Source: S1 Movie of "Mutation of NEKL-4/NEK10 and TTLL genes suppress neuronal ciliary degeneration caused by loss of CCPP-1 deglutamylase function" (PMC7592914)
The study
The authors work on nematode worms whose sensory neurons carry cilia at the ends of their dendrites. They look for genes that affect how stable these cilia are when tubulin glutamylation is disturbed. One protein they examine is NEKL-4, a NIMA-related kinase related to human NEK10.

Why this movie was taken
It is part of the description of where NEKL-4 is found in living worms. The green fluorescent protein mNeonGreen was added by CRISPR to the end of the worm's own nekl-4 gene, so brightness reports NEKL-4 at its normal expression level. The caption gives the region as the amphid distal dendrites, in the head; no mutant or treatment is mentioned. Single grayscale panel, one z slice, widefield microscope, 4.34 frames per second (about 0.23 s apart), 401 frames, so about 92 s if all are consecutive; playback is faster. Scale bar 5 µm. Sex and age are not stated for this movie.

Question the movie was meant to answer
How is NEKL-4::mNeonGreen distributed in the distal dendrites, and how does it behave over time?

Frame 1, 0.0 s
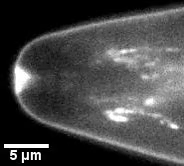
The two amphids are the worm's main head chemosensory organs. Each bundles the dendrites of twelve neurons, which run forward from cell bodies near the nerve ring and end in cilia, most of them exposed through a pore beside the mouth. In these neurons, motors carry cargo along dendritic microtubules to the ciliary base, where intraflagellar transport takes over. Glutamate chains on tubulin tune motor behaviour and microtubule stability, and when they are misregulated cilia can degenerate. This movie asks where endogenous NEKL-4, a kinase linked to that stability, resides and whether it moves.

At this moment NEKL-4 is concentrated unevenly in two dendrite bundles, as rods about 1-2.5 µm long and smaller puncta strung along fine processes. The bright rods begin roughly 10 µm behind the nose, and each bundle has a much fainter patch just ahead, at about 9-10 µm. In adults, the bases of amphid channel cilia are staggered from 9.3 to 12.6 µm behind the nose tip (PMC3965213), so the front rods lie at the level of the bases, and position alone cannot separate dendrite endings from proximal cilia. Farther forward, where the shafts of these cilia should run, no NEKL-4 structure stands out, though a single z slice could miss them. The elongated bodies suggest association with an organelle, possibly mitochondria, but no second marker tests this. The intense mouth signal and body outline are probably cuticle autofluorescence. Motion cannot be judged yet.

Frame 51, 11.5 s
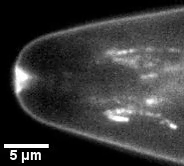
NEKL-4 is mostly held in place in the distal dendrites over these 11.5 s. The large rods at the front of both bundles, and the bright body just inside one bundle, stay within a fraction of a micrometre of their starting positions. Dendritic motors elsewhere typically run at around 0.5-1 µm/s, so a continuously transported body would have covered several micrometres. The carriers are therefore probably docked or paused; if they are mitochondria, such stationary behaviour would be expected, but it does not identify them.

The finer pool looks less settled. Puncta along the thin processes behind the rods change spacing and brightness, including a new patch on the outer process of one bundle. The deposit between the bundles, patchy at first, reads as a continuous rod by 1.8 s and remains so. Small carriers may be moving or rods flexing, but slight focus changes could do the same, and no punctum can be followed on a directed run. No build-up appears in the expected ciliary region.

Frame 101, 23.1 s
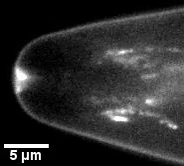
NEKL-4 stays anchored in the distal dendrites for a second 11.5 s. The rods at the front of both bundles, the bright body beside one bundle and the elongated deposit farther back in the same bundle all keep their positions to within about half a micrometre. Holding for over 20 s favours docked carriers over briefly paused ones, and any exchange of NEKL-4 between them and the cytosol would be invisible here.

The clearest change is small: in the bundle with the brightest rod, the thinner rod's tip brightens and reaches a few tenths of a micrometre farther toward the nose by about 17 s and stays there, while the brightest rod shortens at its front by about 0.2 µm. An organelle may be creeping or flexing, though a local depth change could mimic this.

The deposit between the bundles breaks into two spots at 21.2 s and rejoins by 23.1 s, so its earlier change from patchy to continuous was probably fluctuation. The diffuse glow of the head has lost about 40% since the start while the rear deposit, judged against its surroundings, lost only about 10%. Bleaching of autofluorescence and of diffuse label probably explains most of this, rather than NEKL-4 leaving its carriers. The fine faint patches ahead of the rods show no build-up.

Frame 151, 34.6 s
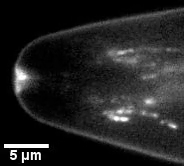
NEKL-4 remains held in place through a third 11.5 s stretch, with the front rods of both bundles, the bright body beside one bundle and the elongated deposit farther back all still where they were. Carriers that stay put for over 30 s are probably tethered, or sit in organelles that rarely move, though NEKL-4 could still exchange with the cytosol unseen.

In the process just behind the brightest rods, NEKL-4 goes from a faint, patchy streak to a clearer thin rod about 1.5-2 µm long by 28.8 s, with brighter ends at 34.6 s. Its summed signal hardly rises and no punctum is seen travelling in to supply it, so a process flexing into the slice, or NEKL-4 rearranging along it, is more likely than delivery.

Within the brightest rod, NEKL-4 resolves into two maxima about 0.7 µm apart, only hinted at from about 28 s and clearer by 34.6 s. The rod was bright enough to clip the display until now, so the two maxima may have been there from the start; this need not be a new constriction or division.

The thinner rod's tip has not advanced further, which weakens the earlier suggestion of creeping. The region ahead of the rods still shows no build-up.

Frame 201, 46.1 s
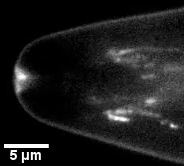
NEKL-4 still sits in anchored carriers, which change shape more than position. The brightest rod keeps two maxima, 0.6-0.9 µm apart, through about 44 s; they then blend, and by 46.1 s the rod is a nearly even body a little over 2 µm long. The maxima return to no new positions and never move apart, which argues against division: one flexible organelle tilting into the slice, or NEKL-4 redistributing along it, fits better, and two bodies in lasting contact cannot be excluded.

Just behind it, the rod with bright ends smooths into a faint strand, so its earlier sharpening was not lasting accumulation.

In the opposite bundle, the inner deposit is remodelled: NEKL-4 forms an oblique arm at its rear at 38.5-40.3 s, then this rear part loses about a quarter of its signal while the front part gains slightly and becomes a distinct spot. Flexible tubular organelles, such as mitochondria, could do this, but so could overlapping dendrites moving slightly in depth. No punctum makes a traceable run. The region where the ciliary shafts should lie shows no gain, but a third of it has now faded to display black, so weak NEKL-4 there would no longer show.

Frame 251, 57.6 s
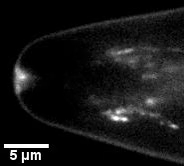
NEKL-4 stays anchored as its carriers change profile. The brightest rod, nearly even at 46.1 s, loses labelling at its front, and its two maxima reappear from about 50 s and deepen through 57.6 s, 0.8-0.9 µm apart. They return at the sites they held before, and do not separate, so the site is a stable feature of this carrier: a constricted organelle, two touching bodies or uneven NEKL-4 along one body would look the same.

Its thinner neighbour also becomes uneven, with NEKL-4 brightest in a spot from about 50 s. The bright body beside the bundle keeps its position and its slightly elongated shape. The small punctum just in front of the rear deposit dims by about a third by 52 s, more than the deposit itself, so it has probably shifted in depth or lost NEKL-4. In the opposite bundle, an oblique arm appears at 50.0 s and is weaker by 51.9 s, while the front rod ends sharper. Such local flexing fits tethered tubular organelles, possibly mitochondria, although local depth changes could contribute. No carrier makes a clear directed run. The region of the ciliary shafts is now mostly at display black, so it cannot be read for faint NEKL-4.

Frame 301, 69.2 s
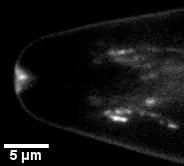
NEKL-4 remains anchored, and the brightest carrier again changes profile without moving away. Its two maxima stay distinct until about 66 s, then blend into an almost continuous rod by 69.2 s. About 15 s of lobing without separation, then blending, makes completed division unlikely. A flexible organelle moving partly out of the slice, or NEKL-4 shifting along it, is more plausible, though two bodies could have stayed in contact.

The other carriers also flex or tilt in place. The thinner neighbour goes from one dominant spot to an elongated body at 63.4-65.2 s, then to separate spots. The deposit between the bundles becomes oblique by 61.5 s. In the opposite bundle, a spot at the rear of the front rod, distinct from 59.5 s, blends back by 67.3 s.

These asynchronous changes, with the body outline steady and equally sharp, are hard to explain by uniform focus drift, but local depth changes could produce them. No carrier makes a clear directed run. Faint patches just ahead of the bundles, at the level expected for the foremost ciliary bases, hold still and show no lasting gain. The region farther forward has faded to display black, so absence of NEKL-4 there cannot be claimed.

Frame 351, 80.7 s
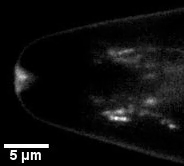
NEKL-4 stays anchored, and its brightest carrier repeats its change of profile in place. Two maxima about 0.8 µm apart are already visible again by 70.3 s, are most distinct at 73.7-76 s, and then blend partly, leaving a shallower dip at 78-80.7 s. Because the maxima keep the same sites and only the dip between them varies, this suits one flexible organelle with two NEKL-4-rich ends, or two lastingly apposed ones, shifting slightly in depth, although NEKL-4 moving along the body would look similar. It further weakens the case for division.

The thinner neighbour loses its rear spot while its front tapers a few tenths of a micrometre farther toward the nose. That is within its earlier fluctuations, so it is not evidence of transport. In the opposite bundle, the front NEKL-4 deposit resolves into a thin oblique rod, probably by tilting.

The deposit between the bundles fades by about a quarter from about 73 s while the strand and the rear deposit of the neighbouring bundle hardly dim, so a depth change or local loss is more likely than bleaching alone. No carrier makes a clear directed run, and the region of the ciliary shafts is too dark on this display to judge.

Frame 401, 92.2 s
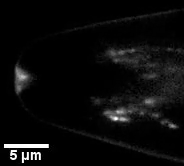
NEKL-4 stays anchored in the distal dendrites to the end of the movie, and the two maxima of its brightest carrier become distinct once more. They are clear by 81.8 s, most sharply divided at about 83-84 s, and stay 0.7-0.9 µm apart through 92.2 s, with the front one brighter from about 85 s. They do not move apart, which fits one flexible organelle or two lastingly apposed ones better than completed division.

Behind the rods, NEKL-4 outlines a curved strand most clearly at 84.6-86.4 s, then looks spotty by 92.2 s. A thin process shifting slightly in depth could explain this; no spot travels along it. The deposit between the bundles is again a clearer short rod, so its earlier fading was not loss. In the opposite bundle, the patch at the very front becomes as bright as the rod behind it over the last few seconds, too briefly to call accumulation.

Across about 92 s, no carrier makes a clear directed run. The faint patches just ahead of the rods gain nothing, and the region farther forward has faded to display black. Human NEK10 is found partly in mitochondria and its depletion fragments them (PMC7189645), which suits these tethered, flexing bodies, but a mitochondrial marker is needed to test it here.

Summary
Amphid sensory neurons send dendrites toward the nose, where each ends in a cilium. Motors run along dendritic microtubules, and tubulin glutamylation tunes both the motors and microtubule stability. NEKL-4, a kinase tied to ciliary stability, sits mainly in rods 1-2.5 µm long and smaller puncta in both dendrite bundles, beginning about 10 µm behind the nose, with a fainter still patch just ahead in each bundle (0.0 s). These bodies keep their places within about half a micrometre for 92 s, so they are probably tethered.

Their profiles do change. The brightest carrier holds two maxima 0.6-0.9 µm apart, hinted at from about 28 s and clear from 34.6 s; before that it clips the display, so they may have been present all along. The dip between them nearly vanishes at about 45-48 s and 67-69 s and is deepest at about 74-76 s and 82-84 s. The maxima keep their sites and never move apart, so completed division is unlikely; flexing, tilting through the slice or NEKL-4 redistributing within the body would fit. Neighbouring strands alternate between smooth and spotty. The diffuse glow fades strongly, by about 40% in the first 23 s, while the rear deposit lost only about 10% against its surroundings; bleaching is the likely main cause.

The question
The movie answers this partly. It shows clearly that NEKL-4 is unevenly concentrated in rod-like and punctate carriers near the dendrite ends (0.0, 46.1, 92.2 s). It also shows that the main carriers are held in place while changing profile (23.1, 46.1, 69.2, 92.2 s). No clear directed run appears along the main processes in any part of the movie. A moving spot about a third as bright as its surroundings should have been noticeable in the first minute; dimmer, briefer or later ones could have escaped.

Exclusion from cilia is less certain. In adults the bases of channel cilia lie 9.3-12.6 µm behind the nose (PMC3965213), the level at which the front rods sit, so without a marker some of this signal could belong to ciliary bases. Farther forward no NEKL-4 structure stands out early on, and from about 46 s that region fades to display black, so later absence there carries little weight. One widefield slice also cannot separate true flexing from depth changes or reveal exchange with the cytosol. The carriers' identity stays open without a second marker.

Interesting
1. NEKL-4 may mark mitochondria. The carriers' size, elongated shape and long docking fit, many dendritic mitochondria in another worm sensory neuron stay stationary (PMC7782850), and human NEK10 is found partly in mitochondria (PMC7189645). The possibility has been pursued in worms: later work studies NEKL-4 in ciliary and mitochondrial function (cited in PMC11318990). Confidence from this movie alone is moderate at best. Co-imaging with a mitochondrial marker would test it, followed by mutants that alter mitochondrial transport.

2. The front rods of both bundles begin at nearly the same distance from the nose (0.0, 92.2 s), although channel cilia bases are staggered over about 3 µm. This could reflect an organelle-docking zone close to the ciliary bases. I am fairly sure of the alignment, but the cause is a guess. The faint patches up to about 1 µm ahead, present and still from the first frame, might be the foremost ciliary bases or out-of-focus label. A transition-zone marker with z-stacks would place both, and tubulin glutamylation mutants would show whether they shift.

3. The brightest carrier keeps two NEKL-4 maxima whose separation into lobes comes and goes. It could be one flexible organelle, two lastingly apposed ones, or NEKL-4 shifting within one body. Confidence in any mechanism is low. Fast two-colour volume imaging with a membrane marker, plus photobleaching of one lobe, would separate these.

